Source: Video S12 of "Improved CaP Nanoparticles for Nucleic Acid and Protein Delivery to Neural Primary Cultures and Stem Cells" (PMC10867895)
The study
The authors make calcium phosphate nanoparticles by a two-step protocol ("teleofection") to deliver DNA, RNA and protein into primary cortical neurons, neural stem cells and cell lines, and test its uses.

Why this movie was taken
It is one of three examples of a spine and an axon from different neurons, in untreated culture. Neurons (rat or mouse; which is not stated here) were transfected serially, with GFP and mCherry plasmids given on separate days so that different cells carry different colours. According to the caption, green marks the dendritic spine and red the axon; both are cell fills, not synaptic markers. Single panel, small crop, no printed clock or scale. Methods for live imaging: confocal z-stacks, 63x oil, projected, one every 2 min for 10 h, at 25 or 65 days in vitro; about 0.066 µm per pixel if the crop was not rescaled. This file has 220 frames, so its exact timing is unsure.

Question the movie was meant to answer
What do the green spine and red axon do over time, in shape, position and contact with each other?

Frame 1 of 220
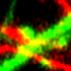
Two neurons meet here: one filled with GFP supplies a dendrite and its spines, and another filled with mCherry supplies the axon. A spine is a small actin-rich protrusion that, in cortical neurons generally, receives most excitatory input. Actin turnover reshapes its head over minutes, while the axon can swell at boutons, where vesicles gather, or shift as cargo and membrane move through it. Because each fill spreads through the cytoplasm, it reports cell shape and not whether a synapse is present or active. The experiment asks whether spine and axon, left untreated, hold their shapes and their apposition or keep probing and letting go.

At the start, the GFP dendrite crosses the field obliquely and carries a stubby, rounded protrusion, probably the spine, pressed against a thick stretch of mCherry axon that could be a bouton. A shorter bulge on the dendrite's opposite side may be a second spine. Other mCherry processes cross or touch the dendrite, so it already has several potential partners. Both fills overlap along the spine's edge and at the crossings, which puts the membranes close together, but a projected z-stack cannot separate touching from passing above. A thin, faint GFP process nearby may be a filopodium or a fine neurite.

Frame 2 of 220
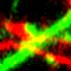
The spine and axon stay together over this single interval, probably about 2 min, while their outlines change only slightly. Dendrite, spine and axons all shift in the same direction by a similar amount, so this is drift of the culture or stage rather than neurites moving past one another. With that shift set aside, the GFP spine looks a little narrower and more finger-like, and the mCherry swelling beside it looks broader, yet their shared edge persists. Actin turnover in the spine and movement of membrane or cargo in the axon could reshape them this fast, but one step cannot separate that from a small change in focus or projection.

The bulge on the dendrite's other side and the small GFP-positive spot on the lower axon also keep their places relative to their neighbours. Continued apposition fits a held contact, though cell fills cannot show adhesion or a synapse.

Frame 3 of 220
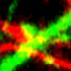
The spine head broadens again while keeping its side against the mCherry axon, so the narrowing seen one step earlier was a brief fluctuation, not the start of retraction. Allowing for another shared drift of all the neurites, the GFP spine is now a blunt, wide lobe, and the band where both fills overlap runs along most of its axon-facing edge. In spines generally, actin assembling and disassembling beneath the membrane reshapes the head on this timescale; that is the likely cause here, although a tilt or focus change could also widen the projection.

The small GFP-positive spot on the lower axon is now joined to the dendrite by a thin, continuous GFP stalk, so it is probably the head of a second, thin-necked spine that meets this axon. The mCherry swelling beside the main spine looks somewhat narrower, and the overlap where the processes cross the dendrite breaks into separate patches. This may reflect small shifts of the axon over the shaft, or changes in brightness or focus.

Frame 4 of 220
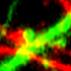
The spine head draws in to a narrower, rounder knob, mostly by giving up width on its axon-facing side, yet it stays joined to the mCherry swelling. Once the shared drift is set aside, its free side keeps pace with the dendrite while the axon-facing edge shifts inward, and the axon's edge follows, so the zone of overlap thins to a curved band rather than opening into a gap. Having narrowed, widened and narrowed again, the spine seems to fluctuate around a stable position, probably through actin turnover, though tilt or focus could contribute. Axon and spine moving together would fit adhesion, but close packing or blur between the two fills could look the same.

The swelling is also more compact, and the mCherry linking it to the small double-labelled spot at its far end has dimmed, perhaps because cytoplasm shifted or that stretch left focus. The bulge on the dendrite's opposite side now appears as a hooked protrusion, still attached.

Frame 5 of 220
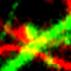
The spine now lengthens and leans toward the axon instead of shrinking further, and its side stays against the mCherry swelling. Once the shared drift is removed, its base keeps its place on the dendrite while the tip reaches farther out and toward the axon, turning the round knob into a slanted finger. The swelling changes with it, becoming a narrower band alongside the spine, and the two fills overlap in a straight strip along most of that side. Actin assembly could push the tip out this quickly, but a spine pivoting on its neck, or a change in focus, would look similar. The matching change in the axon fits two membranes held or packed together, without proving adhesion.

The mCherry link from the swelling to the double-labelled spot at its far end is visible again, so its earlier dimming was not a break. The hooked protrusion's connection to the dendrite is fainter and the thin GFP process looks beaded, but both are too dim to call retraction or fragmentation.

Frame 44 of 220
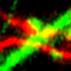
The spine and axon have kept their pairing over roughly 39 intervals, about 80 min if frames are 2 min apart, while the spine has become a larger, more distinct head. Dendrite, spine and axon have drifted together, but the GFP spine still rises from the same place on the dendrite with its side against the mCherry swelling. Within the first 15 or so frames of this interval the head's GFP-bright area grew by about a third, and GFP dimmed between head and shaft, as expected of a rounded head on a narrower neck. On top of this gain the head keeps alternating between a rounded cap and a slanted finger, probably driven by actin turnover. Contact now runs more obliquely, suggesting that the spine leans further over the axon.

The axon remodels too: mCherry often fills the stretch beyond the swelling, making it look less like an isolated bulge, perhaps as cytoplasm or cargo redistributes. It is also stronger on the dendrite's other side, where a strand continues from the crossing beside the spine base to a second GFP protrusion, so this axon passes across the shaft. The persistence of the main pairing fits a stable adhesion, possibly a synapse, but close packing could also explain it.

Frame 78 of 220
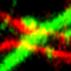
The spine and axon stay paired through another 34 intervals, about 68 min at 2 min per frame, but the way they fit together has changed. Around frame 50 mCherry briefly covered more of the spine head and then withdrew, while the axon beyond the swelling brightened for roughly 20 frames and dimmed again, probably a passing shift of axonal cytoplasm or cargo. The GFP head is now usually a rounded cap leaning over the mCherry swelling, and the overlap lies in its lower part and neck. The axon runs beneath the head, past the neck and on to its crossing of the dendrite, with little mCherry on the head's far side, so it underlies the spine more than it cups it. Actin remodelling in the head, with small movements of the axon, probably produced this, though a tilt in the projected stack could mimic it. GFP still dips between head and shaft, so the head remains set off by a neck.

On the dendrite's other side, the double-labelled spot on the lower axon persists while changing shape and stays bridged to the dendrite by faint GFP, which supports a second, thin-necked spine. A fine mCherry strand nearby is dim but keeps its place.

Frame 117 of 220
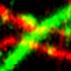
The axon changes most away from the spine in these 39 intervals, about 78 min at 2 min per frame: over a few frames from about frame 113, the stretch beyond the swelling fills strongly with mCherry. This brightening reaches where the thin GFP neurite crosses the axon, and a dimmer stretch separates it from the swelling. It remains after correcting for drift, so axonal cytoplasm, cargo or a thicker part of the axon has probably moved in, though a fill cannot say which.

The spine and axon remain joined meanwhile. The GFP head leans further over the mCherry swelling than before, usually as a slanted cap, and overlap runs as an oblique band along its axon-facing underside. The total overlap is little changed, so the contact has turned rather than widened. Actin-driven reshaping of the head against a held axon would explain this, though tilt or close packing remains possible. The double-labelled spot on the lower axon persists but is smaller, and its GFP link to the dendrite is fainter than before without being lost, which fits a second spine with a thin neck.

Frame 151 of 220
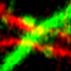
The axon's outer limb keeps rearranging over another 34 intervals, about 68 min at 2 min per frame. The mCherry-rich stretch beyond the swelling stays bright and, by about frame 138, bends away more steeply to lie beside the thin GFP neurite, where little mCherry was present before. The axon may be thickening or swinging toward that neurite, but its far end lies outside the field, so movement of a thicker segment into view is equally possible.

The first spine still rests against its mCherry swelling, its head alternating between a rounded knob and a slanted cap. GFP now dips more deeply between head and shaft, as if the neck has thinned, while the overlap with the axon is somewhat smaller. This fits a held contact with continuing remodelling.

The second contact, on the lower axon, keeps a faint GFP stalk to the dendrite that sharpens into a straight line about 4 min before this frame. Its head recovers slightly in size and often extends past the axon's far edge. A thin-necked spine whose head is reshaped by actin explains this better than a chance overlap, although a filopodium is not excluded. The lower mCherry axon crosses the shaft without a break.

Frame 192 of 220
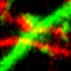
The main spine keeps its partner through another 41 intervals, about 82 min at 2 min per frame, but its head is losing GFP: the mean signal over it falls by about a fifth and its bright area shrinks, while the dendrite stays bright. The head is also more diffuse and spreads back toward the dendrite, so it looks less like a separate cap. Partial loss of head volume through actin disassembly would do this, though a slow tilt or local change in depth could also soften it.

The axon beside it looks more compact, mainly because mCherry has thinned from the stretch leading away while the part nearest the spine has kept its signal. The swelling as a whole is no brighter or thicker, so material has not clearly gathered at the contact. Farther out, the limb beside the thin GFP neurite goes on brightening, so axonal contents may be shifting outward.

Across the dendrite, mCherry still runs as a patchy strand from the crossing to a bright patch beside a GFP protrusion, so the same axon may meet another spine there. On the lower axon the second GFP head sits along the far edge, still joined to the dendrite by faint GFP.

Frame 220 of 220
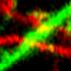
The axon abruptly spreads onto the spine head in this last stretch of 28 intervals, about 56 min at 2 min per frame, the sharpest change in this pairing so far. Between about frames 198 and 201, some 4-6 min, mCherry moves from beside the head to cover it and reach its far side, and it stays there as the swelling beside the spine fades. The dendrite, the crossing and their sharpness hold steady, so this is a local rearrangement rather than drift or refocusing of the whole field. The axon has probably rolled, swelled or extended over the spine, though a local tilt could also stack the two in projection.

The GFP head, already fading, thins further into a dim, patchy, double-labelled cap with about half its GFP at its fullest. A neighbouring GFP protrusion does not fade, which argues against bleaching, so the spine has probably shrunk through actin disassembly. Faint GFP still links the cap to the dendrite, so this is not clear elimination.

Overlap on the shaft beside the spine base is nearly unchanged, so the contact has moved over the head rather than down to the shaft. The second contact on the lower axon persists as a smaller spot. Association has outlasted stable shape, but fills cannot show whether a synapse survives.

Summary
A GFP-filled dendrite meets mCherry-filled axons from another neuron, and its main spine and one axon remain associated through about 7.3 h, if frames are 2 min apart. The spine keeps its place on the dendrite while its head changes between a rounded knob and a slanted finger or cap, in single intervals at the start and repeatedly afterwards. Actin turnover probably drives this, although projection and focus add fluctuation. The head's bright area grows by about a third within the first 40 min and becomes set off by a neck; it leans further over the axon by about 2.6–3.9 h (frames 78–117), then slowly loses GFP from about 5 h. The axon's outer stretch fills with mCherry from about 3.7 h (frame 113) and later lies beside a thin GFP neurite. At about 6.6–6.7 h (frames 198–201) mCherry spreads abruptly over the spine head and stays, and the head ends as a dim, double-labelled cap. A second contact, probably a thin-necked spine on the lower axon, persists throughout.

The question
The movie answers this partly. In shape, the spine head fluctuates, enlarges early (frames 6–44) and then loses GFP (from about frame 150), ending with about half its fullest signal. In position, spine base, dendrite and crossing axons stay together after drift is removed; the exception is the axon's shift of mCherry onto the head at frames 198–201, roughly 0.25 µm if the crop was not rescaled. In contact, the signals stay adjacent or overlapping in the sampled frames, changing from a side strip to an underlying oblique band and finally to an overlay. A resolution-limited projection cannot prove membrane contact, and cell fills cannot show a synapse. The ending is ambiguous: shrinkage beneath the axon, local tilt and the start of elimination all remain possible.

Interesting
First, the axon may envelop a shrinking spine. The head loses GFP for more than an hour before mCherry covers it within 4–6 min, so the fading precedes the covering. Confidence is high that the signals moved locally, because the dendrite and crossing did not, but low that this is wrapping rather than rolling or tilt. Electron microscopy shows cortical boutons enclosing spinules (PMC7568603), much finer projections than this head, so the comparison is loose. Unprojected stacks, super-resolution imaging, and PSD-95 and synaptophysin labels would test it.

Second, the double-labelled spot on the lower axon is probably a thin-necked spine. A faint GFP stalk joins it to the dendrite throughout the movie, weakest around frames 79–117 and clearest in single frames such as 3, 5 and 149. Confidence is moderate to high for a GFP link and low for a synapse. A membrane label or correlative electron microscopy would resolve the neck. The upper axon also crosses the shaft to another GFP protrusion, so it may contact two spines of one dendrite.

Third, axonal volume or cargo redistributes along the spine's partner. mCherry in its outer stretch roughly doubles from about frame 113 even after drift correction, while the spine-side swelling weakens and then fades. Confidence is high for the brightening and low for transport, because the axon's far end is out of view. A wider field with labelled vesicles or mitochondria would separate transport, thickening and movement of the axon.

